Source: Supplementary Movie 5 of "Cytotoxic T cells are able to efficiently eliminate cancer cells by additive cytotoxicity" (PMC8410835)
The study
The authors film mouse cytotoxic T lymphocytes (CTL) meeting tumour cells, in 3D collagen culture and in living mice, with reporters of damage in the tumour cells, and ask how contacts with CTL relate to the fate of the tumour cell.

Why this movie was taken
It follows a B16F10/OVA mouse melanoma cell (outlined and labelled in the first frame) in co-culture with activated OT1 CTL, which recognise the OVA peptide the melanoma cells carry. CTL are shown in green (dsRed, recoloured); two are labelled CTL 1 and CTL 2. The melanoma cells express the calcium sensor GCaMP6s, shown in the Fire colour scale (dark blue/purple low, through red and yellow, to white high). The authors use brief calcium influx as a proxy for perforin pores in the tumour cell membrane. Single panel; field about 140 x 85 µm; scale bar 20 µm. The printed clock (h:min:s) runs from 00:00:00 to 01:18:50; the methods give 8 to 12 s between frames for this reporter. Some movie frames are repeats.

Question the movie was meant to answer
When and where does calcium change in the melanoma cell relative to contacts with CTL, and what happens to that cell?

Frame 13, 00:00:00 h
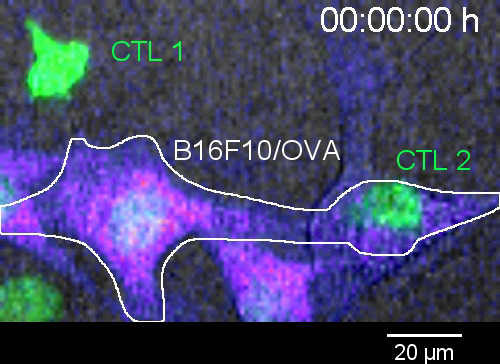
The system is a killing contact between T cells and a tumour cell. OT1 CTL carry a T-cell receptor for the OVA peptide, which this B16F10/OVA melanoma cell presents on MHC class I. From other work, recognition makes a CTL form a synapse and release perforin and granzymes. Perforin pores admit extracellular calcium until membrane repair reseals them, while granzymes entering the cytosol can trigger apoptosis; calcium influx is seen in perforin-treated cells that otherwise stay intact [PMC3171411]. GCaMP6s should report such an influx as a brief rise in the melanoma cell, so the movie can test whether each rise follows a CTL contact and whether one hit, or several, changes the cell's fate.

The melanoma cell now looks intact and at rest: it is well spread, with long processes and no blebbing or rounding, and its GCaMP6s signal is low and fairly even over the body. The pale disc in the body is its nucleus, because these cells also carry H2B-mCherry, which the movie's title card shows in the same display as the CTL, so it is not a calcium event. A neighbouring melanoma cell has a similar GCaMP6s level. CTL 2 already lies over the far process, without a local calcium rise, so contact, if it is one, has not produced a detectable hit at this moment. CTL 1 is still separate, roughly 10 µm away, with the angular, pointed shape of a motile T cell.

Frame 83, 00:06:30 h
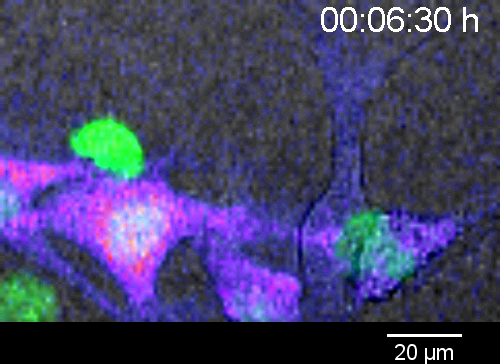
CTL 2 delivers the first detectable hit to the melanoma cell, far from its cell body. At 1:30 GCaMP6s flares in a spot a few micrometres wide beside CTL 2, and 10 s later the signal fills the process, reaching about 40 µm toward the body and into the thin tip, while the body itself rises only slightly and a little later. This order fits calcium entering through perforin pores at the contact and spreading through the cytosol, perhaps amplified by release from internal stores. The melanoma cell lying just below the process brightens weakly for a single 10 s step at 1:40, perhaps by overlap or a small hit of its own, while the other neighbour does not, so the influx is largely confined to one target. CTL 2's overlap was therefore probably a real contact.

The signal collapses by 2:00 and is back at baseline by 2:10, a pulse of about 40 s, consistent with pore resealing and calcium clearance. CTL 1 meanwhile reaches the body, flattens against it, then rounds up but stays attached, without a clear calcium rise; the pale rim at its base may just be overlap of the two cells. The target remains spread, without blebbing, so it has survived this hit so far.

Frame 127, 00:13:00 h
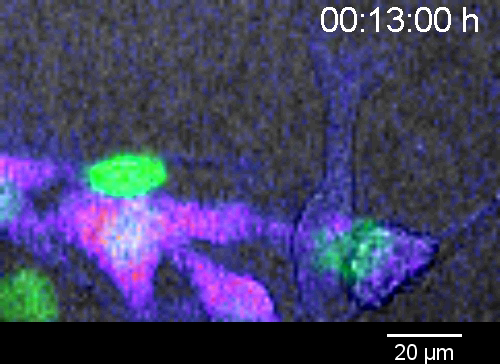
The melanoma cell now undergoes a second calcium transient, this time in its body, where CTL 1 is attached. At 6:50 GCaMP6s rises across the whole body within one 10 s step while the far process around CTL 2 stays low, the reverse of the first event. This makes CTL 1 the likely source, several minutes after it made contact, a delay that would allow for synapse formation and granule delivery. The rise is already cell-body-wide when seen, even at this time resolution, so its entry point is unresolved, and release from internal stores could contribute or be an alternative.

Most of the rise is gone by 7:00, a pulse of only 10–20 s that leaves the body marginally brighter than before, again consistent with resealing and calcium clearance. CTL 1 does not leave after the transient: it broadens along the body by 11:50, perhaps enlarging its contact. CTL 2 also remains; at 11:00–11:20 GCaMP6s rises weakly in the process tip right beside it, possibly a small local influx. The tip draws in by about 5 µm, which could be ordinary remodelling or early loss of adhesion. The body shows no blebbing or rounding, so two probable hits have not yet visibly killed the cell.

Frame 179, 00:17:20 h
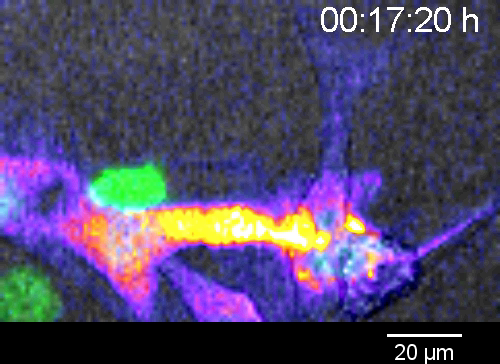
The melanoma cell now takes two more probable hits, one at each CTL contact. At 13:10 GCaMP6s flares in a small spot beneath one edge of CTL 1, where the body meets the process, while the rest of the cell is still near baseline; 10 s later the signal has spread through the body and along the process. Calcium therefore first rises at the CTL 1 contact, which strengthens the case that CTL 1 caused the previous transient. The signal has largely fallen by 13:40–13:50. A small spot beside CTL 2 also rises at 13:20–13:30, perhaps a weak separate influx.

The proximal process stays moderately raised from about 15:30 to 17:00. Then, within the single 10 s step to 17:20, calcium surges through the whole process and in patches around CTL 2, while the body rises much less. CTL 2 is therefore the likelier source, though the spread is too fast to show where it began and internal stores may contribute. The melanoma cell below the process stays low. The process looks wider, but brightening may simply reveal its thin margins. The target remains spread, so repeated hits are accumulating without visible death yet.

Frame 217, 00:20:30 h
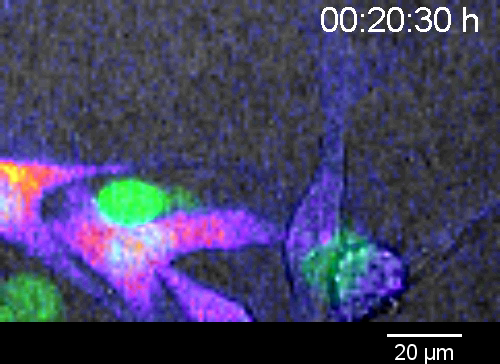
The melanoma cell clears its latest calcium load within about a minute. Within 10 s of the 17:20 peak, GCaMP6s has collapsed around CTL 2, while the process nearer the body stays high and falls only over the next 20 to 60 s. This order suggests that entry at CTL 2 stopped, probably by pore resealing, while pumps cleared the calcium left behind; thin parts may also clear faster because they have more membrane per volume. The broad flanks near CTL 2 disappear with the signal, so the apparent widening was mostly thin margins made visible.

The target is still spread and unblebbed at 20:30. CTL 2 stays at the far process and becomes more compact. CTL 1 rounds up on the body and puts out a faint extension along the process, perhaps repositioning, without a new target rise. The neighbouring melanoma cell beyond CTL 1 brightens at 17:50 and again at 20:30, each time for about 10 s. It has flickered like this repeatedly since about 3:10, often without a visible CTL contact, so these are more likely spontaneous signals, or movement of its thin edge through focus, than hits.

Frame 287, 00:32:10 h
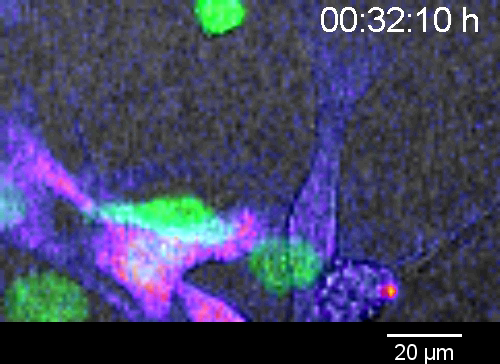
The melanoma cell goes through a lull in calcium while its contacts with the CTL change shape. GCaMP6s shows no cell-wide surge at any point in these minutes. CTL 1 flattens from a compact oval into a wedge roughly 30 µm long over the body and base of the process, and its pale overlap rim widens, partly because it now lies near the target's H2B-mCherry nucleus. It is probably enlarging its contact, which shows that a spread CTL need not be delivering a detectable hit.

The target's process shortens by several more micrometres and its blunt end brightens slightly, perhaps because it thickens as it retracts. CTL 2 moves about 14 µm with it, toward the body, leaving a granular, rounded cell. A spot on that cell's far edge, away from CTL 2, flares at 31:20, fades and flares again at 32:10; its cause is unclear.

The neighbour's calcium keeps flickering, for example at 20:50, 23:30 and 29:40–30:20, each time briefly. Its extension later reaches CTL 1's end, making contact plausible, but the flickers began long before. Another CTL arrives, but the target remains attached and unblebbed.

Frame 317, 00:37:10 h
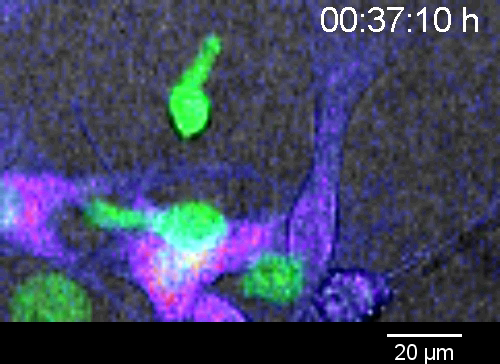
The melanoma cell stays in its calcium lull while its contact with CTL 1 is remodelled. GCaMP6s shows no surge at any point in this interval. The flank beneath CTL 1's far end draws in by several micrometres as the body shifts toward CTL 2, so the target is still moving and attached, without blebbing. CTL 1 gathers into a rounded mass over the body and leaves a narrow tail largely off it. Its contact has probably concentrated rather than broken.

The neighbour's extension swings away from CTL 1 by 33:00, so any contact was brief and gave no visible hit. The granular cell's spot is also gone by then.

A new CTL crawls in at roughly 5–7 µm/min, turns, and stretches out a thin trailing end, a typical amoeboid T-cell shape. It is still about 18 µm from CTL 1, so it cannot yet contribute by contact.

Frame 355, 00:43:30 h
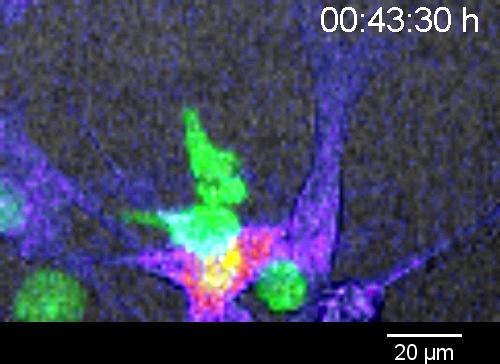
The melanoma cell's lull ends with a brief calcium rise, followed by a longer one. At 37:40 GCaMP6s flares beneath the edge of CTL 1, where the body meets the process, and is largely gone 10 s later, which fits another small, quickly repaired hit from CTL 1. From about 39:40 the signal climbs again over the body and process base. It peaks at 41:40–42:10, most strongly in the process that leaves the body on the side away from CTL 1, and a thin process running to the body lights up at 42:10; the body then stays raised to 43:30. This longer rise does not begin at a visible synapse, so store release, many small influxes or a contact out of view could explain it, and the body also draws in its flank, which would make it thicker and brighter. The bright patch near CTL 1 at 43:30 lies over the nucleus, whose H2B-mCherry adds to the display, so it does not mark an entry site.

CTL 1 stays attached as its tail shortens, and CTL 2 rounds into a smooth sphere beside the process. There is still no blebbing. The new CTL creeps closer until about 41:20, then closes the last 11 µm in two minutes, crossing a neighbour's thin process, and meets CTL 1. It arrives after the rise began, so contact by it did not start the rise, and it touches CTL 1 rather than clearly touching the target.

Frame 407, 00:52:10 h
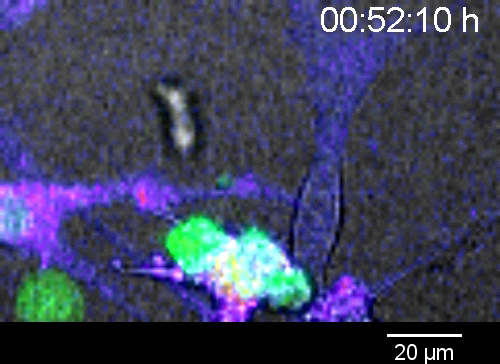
The melanoma cell holds its calcium high for several minutes, then partly brings it down while it begins to contract under three CTL. GCaMP6s over the body stays on its plateau until about 48:00, far longer than the earlier transients, which cleared within about a minute. Repeated or slowly sealed pores, store release or weakened pumping could explain this. The signal then eases, and by about 51:20 most of the body is close to its level before the rise, with a brighter patch left between the CTL. A contracting, thicker cell should look brighter, so the fall is probably a partial recovery, although overlying CTL and loss of focus could hide some signal.

The new CTL slides onto the body beside CTL 1 by 45:00, so it may now add hits, but the rise preceded it. Its rear thins to a tether ending in a small remnant, perhaps because it adheres there as the CTL body advances.

From about 47:50 the target's edge near CTL 2 draws in, and by 52:10 its opposite process is thin and beaded, like retraction fibres. The mottled body, packed between the CTL and including its labelled nucleus, suggests early apoptotic contraction, but clear blebs are not resolved. A neighbour meanwhile extends a process past the cluster, so collapse is confined to the attacked cell.

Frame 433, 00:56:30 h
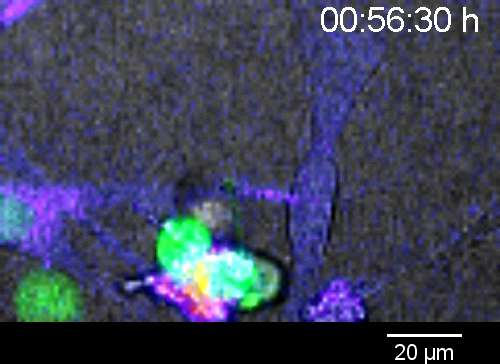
The melanoma cell keeps contracting while carrying only a partial calcium load. GCaMP6s over most of it is now near its resting level, and a brighter core persists between the CTL, rising modestly at 54:00–54:40 and at 56:20. Small repeated influxes, or calcium trapped where the cell is thickest, could maintain the core. Contraction therefore continues without a cell-wide calcium surge, which favours a death programme already under way, probably apoptosis, over collapse driven by calcium alone. The beaded process is short and knotted by 53:40, and the CTL–target cluster shifts several micrometres away from the granular neighbour. A rounded, dark-rimmed body swells at the cluster's edge, where CTL 2 probably lay; it carries weak CTL label and no clear GCaMP6s, so it is more likely CTL 2 partly out of focus than a target bleb.

The granular melanoma cell flares at 53:40, falls by 54:40, flares again at 55:00 and is low by 55:50. No CTL visibly touches it, and the gap is widening, so these may be spontaneous or stress-related spikes, a caution that a brief rise alone does not prove a perforin hit.

An unlabelled cell rounds up and approaches at about 6 µm/min, a lymphocyte-like speed, reaching the cluster by 56:30; its identity is unknown.

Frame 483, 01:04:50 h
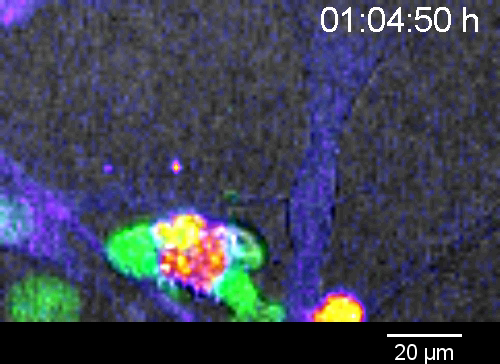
The melanoma cell now appears to be dying, and its calcium first falls before it climbs. GCaMP6s sinks to its lowest level of the movie at about 58:40–1:00:00, although the cell is contracting and should look brighter; the overlying CTL or a focus shift may exaggerate this. From about 1:01:00 it climbs and stays high, while between 1:02:00 and 1:03:30 the cell gives up its last spread margin and gathers into a lobed, bleb-like mass about 20 µm across. Contraction and blebbing favour apoptosis, probably granzyme-driven, though membrane rupture is not reported here. The late rise probably reflects a final loss of calcium control and comes after contraction was already advanced, so it looks more like a consequence of dying than its trigger; rounding and the CTL sliding aside also reveal more signal. The CTL remain at its rim, and one stretches away toward the granular cell, as if starting to leave.

The granular cell flares at 56:40 and 59:20, then stays mostly high from about 1:00:20 as it becomes smooth and round. Its spikes may therefore have been early signs of damage, but no CTL contact is visible. A neighbour's process beside the cluster flares at 1:03:30 and recovers by 1:04:50, but neighbours have flickered without visible CTL contact, so this need not be a hit. The unlabelled cell slips past and fades by 59:20, so it probably played little part.

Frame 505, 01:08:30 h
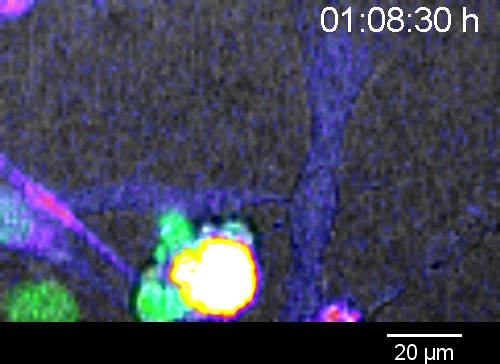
The melanoma cell loses what remained of its calcium control. The high GCaMP6s signal spreads from patches to almost the whole mass by 1:06:40, then reaches the top of the display scale over most of it by 1:08:30, with no recovery. The lobed surface gives way to a smooth, taut sphere a little over 20 µm across. Massive influx with swelling, or one large merging bleb, probably explains this, suggesting apoptosis is progressing toward secondary necrosis. The membrane cannot yet be fully open, because the sensor is retained.

CTL stay at the target throughout. One curves into a crescent and partly peels off; a pale one sits on the opposite rim. The CTL that was reaching toward the granular cell draws its extension back to the target between 1:06:50 and 1:07:20 and slips out of sight beneath it, so it did not leave. A bright CTL front emerges up the target's side beside the crescent at 1:08:10–1:08:30, possibly the same cell.

The granular cell's calcium falls and rises several times, so its sustained rise was not terminal. A neighbour's process reaching the crescent-shaped CTL brightens at 1:05:10, 1:06:40 and 1:08:30, recovering between; its brightest part lies away from the contact, and this cell has flickered since early in the movie, so hits are not the likeliest cause.

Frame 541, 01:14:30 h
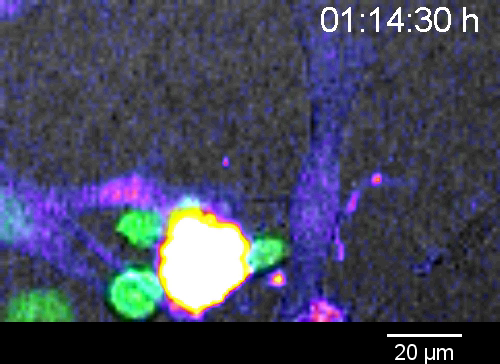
The melanoma cell is now locked in terminal calcium overload: GCaMP6s stays at the top of the display scale throughout, while the taut sphere becomes uneven. A broad lobe bulges out by 1:12:30, set off by a notch that smooths away by 1:14:30, and the outline grows to about 25 by 29 µm. Blebbing and swelling of a cell that no longer controls its ions probably explain this, though saturation exaggerates size. The retained sensor still argues against full rupture. Small bright bodies appear beside it from 1:11:30, possibly shed apoptotic fragments.

Three CTL remain at the target: the pale one at its rim slides around it and protrudes on the far side by 1:14:30. Another, splayed at first, ends compact and barely touching, perhaps detaching.

A neighbour's thin process that ends at the round CTL brightens briefly at 1:11:20, 1:12:30–1:12:40 and 1:13:50, recovering each time, and another process rises beside a CTL at 1:14:30. The place is right for sublethal hits, but this neighbour also flickered long before CTL reached it, so these rises cannot be assigned to the CTL. The granular cell keeps fluctuating without visible contact.

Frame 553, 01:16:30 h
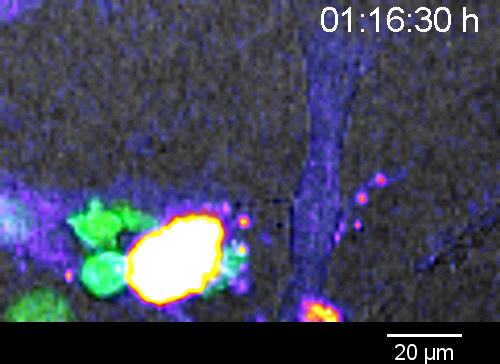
The melanoma cell, now apparently unable to crawl, is being dragged: the saturated mass slides about 6–7 µm in 2 minutes with its attached CTL, continuing a slower shift, while the tall neighbour stays put, so this is not drift. Crawling CTL probably supply the traction, possibly helped by the thin process stretched past the round CTL, and the mass elongates along an oblique axis. It still holds its sensor, so gross rupture remains unlikely. More small GCaMP6s-bright bodies gather along its trailing rim, favouring fragment shedding.

The upper CTL re-widens its contact at first, then pulls out and stays joined by a narrow bridge, so detachment is under way but incomplete. The pale CTL flattens or breaks up in outline against the trailing rim.

That thin process brightens at 1:15:10 and 1:15:30, fades and returns at 1:16:10, strongest near the target. Hits on a neighbour could explain this, but so could a target tether moving through focus or the neighbour's own flicker. The other process lost its 1:14:30 rise within 20 s, consistent with either a sublethal event or spontaneous signalling. A distant process breaks into beads without visible CTL contact.

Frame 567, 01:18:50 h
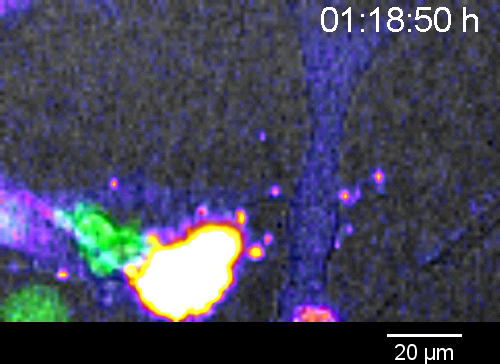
The dying melanoma cell keeps breaking up at its surface. GCaMP6s stays saturated, while small knobs bud from a previously smoother rim, some right beside the CTL contacts. Several bright bodies lie free, and one wanders roughly 15 µm in 2 minutes, which strengthens the case for shed fragments. The main mass still keeps its sensor, so the movie ends in terminal calcium overload, probably late apoptosis, without visible rupture.

The dragging does not continue: the target slips about 4 µm partly back. The upper CTL thins and stretches to a neighbour's process, then shortens against the target again, so its expected detachment never completes. The round CTL shrinks and merges in outline with it, and the pale CTL is lost from view by 1:18:00. The neighbour's process brightens again near the CTL tip by 1:18:50; a hit is possible, but this cell has flickered throughout.

Overall, the early calcium rises recovered, and collapse followed only after several, consistent with accumulating sublethal damage, though this single cell cannot prove it.

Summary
OT1 CTL recognise the OVA peptide on a melanoma cell and, from other work, release perforin and granzymes at the contact. GCaMP6s reports the calcium that perforin pores would admit. The melanoma cell began spread, with low calcium. CTL 2 probably hit its far process at 1:30–1:50, and CTL 1, after several minutes attached, probably hit its body at 6:50. Further rises began beneath CTL 1's edge at 13:10 and around CTL 2 at 17:20. The cell cleared each rise within about a minute, consistent with pore resealing and calcium pumping, and stayed spread. After about 20 minutes without a surge, a brief flare appeared beneath CTL 1's edge at 37:40, then calcium climbed from about 39:40, peaked at 41:40–42:10 and stayed on a plateau until about 48:00. A third CTL joined by 45:00. The cell contracted from 47:50 while its calcium eased, reaching its lowest level at about 58:40–1:00:00. Calcium then climbed from 1:01:00 as the cell rounded into a lobed mass (1:02:00–1:03:30), and saturated the display by 1:08:30. The cell then swelled and probably shed fragments until 1:18:50, with CTL still attached. It kept its sensor, so gross rupture was not seen.

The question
The movie answers this partly. Location is clearest at 1:30, when calcium rose first beside CTL 2, and at 13:10, when it rose first beneath CTL 1's edge; the 37:40 flare also lay there. The 6:50 and 17:20 rises filled the body or the process within one 10 s step, so they match the contacts less precisely, and the 41:40–42:10 peak lay away from CTL 1. Contact alone did not guarantee a rise, since both CTL stayed attached through quiet periods. The early rises were survived. The long rise of about 8 minutes was followed by contraction, partial calcium recovery, rounding and only then terminal overload, so the cell apparently died and the final overload looks like a late consequence. Whether accumulated hits killed it remains unproven: perforin, granzyme and caspases were not imaged, store release is possible, CTL overlap and focus affect the late signal, and this is one cell.

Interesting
1. Calcium also rose without visible CTL contact: the granular melanoma cell flared at 53:40, 55:00, 56:40 and later, and a neighbouring melanoma cell flickered briefly at least 20 times from 3:10 on. They could be stressed, damaged earlier, touched out of focus or signalling spontaneously, so calcium rises alone may miscount hits. I am confident of the rises, not the cause. Test: volumetric imaging with perforin-deficient CTL or no CTL.

2. Early calcium rises were largely confined to the process or the body. Cell shape may limit how far damage signals spread, so hit position might matter. Confidence is moderate, since thickness affects brightness. Test: a ratiometric sensor, with local laser pores in process or body and repair and survival measured.

3. Contraction advanced while calcium was falling, at 48:00–1:00:00. The death programme may therefore be set going earlier and not need sustained high calcium. Confidence is moderate, because CTL cover the cell then. Test: image a caspase reporter together with calcium in the same cell.

4. CTL stayed on the dying cell, which slid about 6–7 µm with them at 1:14:30–1:16:30, and one stretched to a neighbour and then shortened back. Lingering could delay serial killing or spread hits to neighbours. I am confident of the persistence, less so that CTL supplied the traction. Test: compare detachment times with caspases inhibited, and track traction with matrix beads.

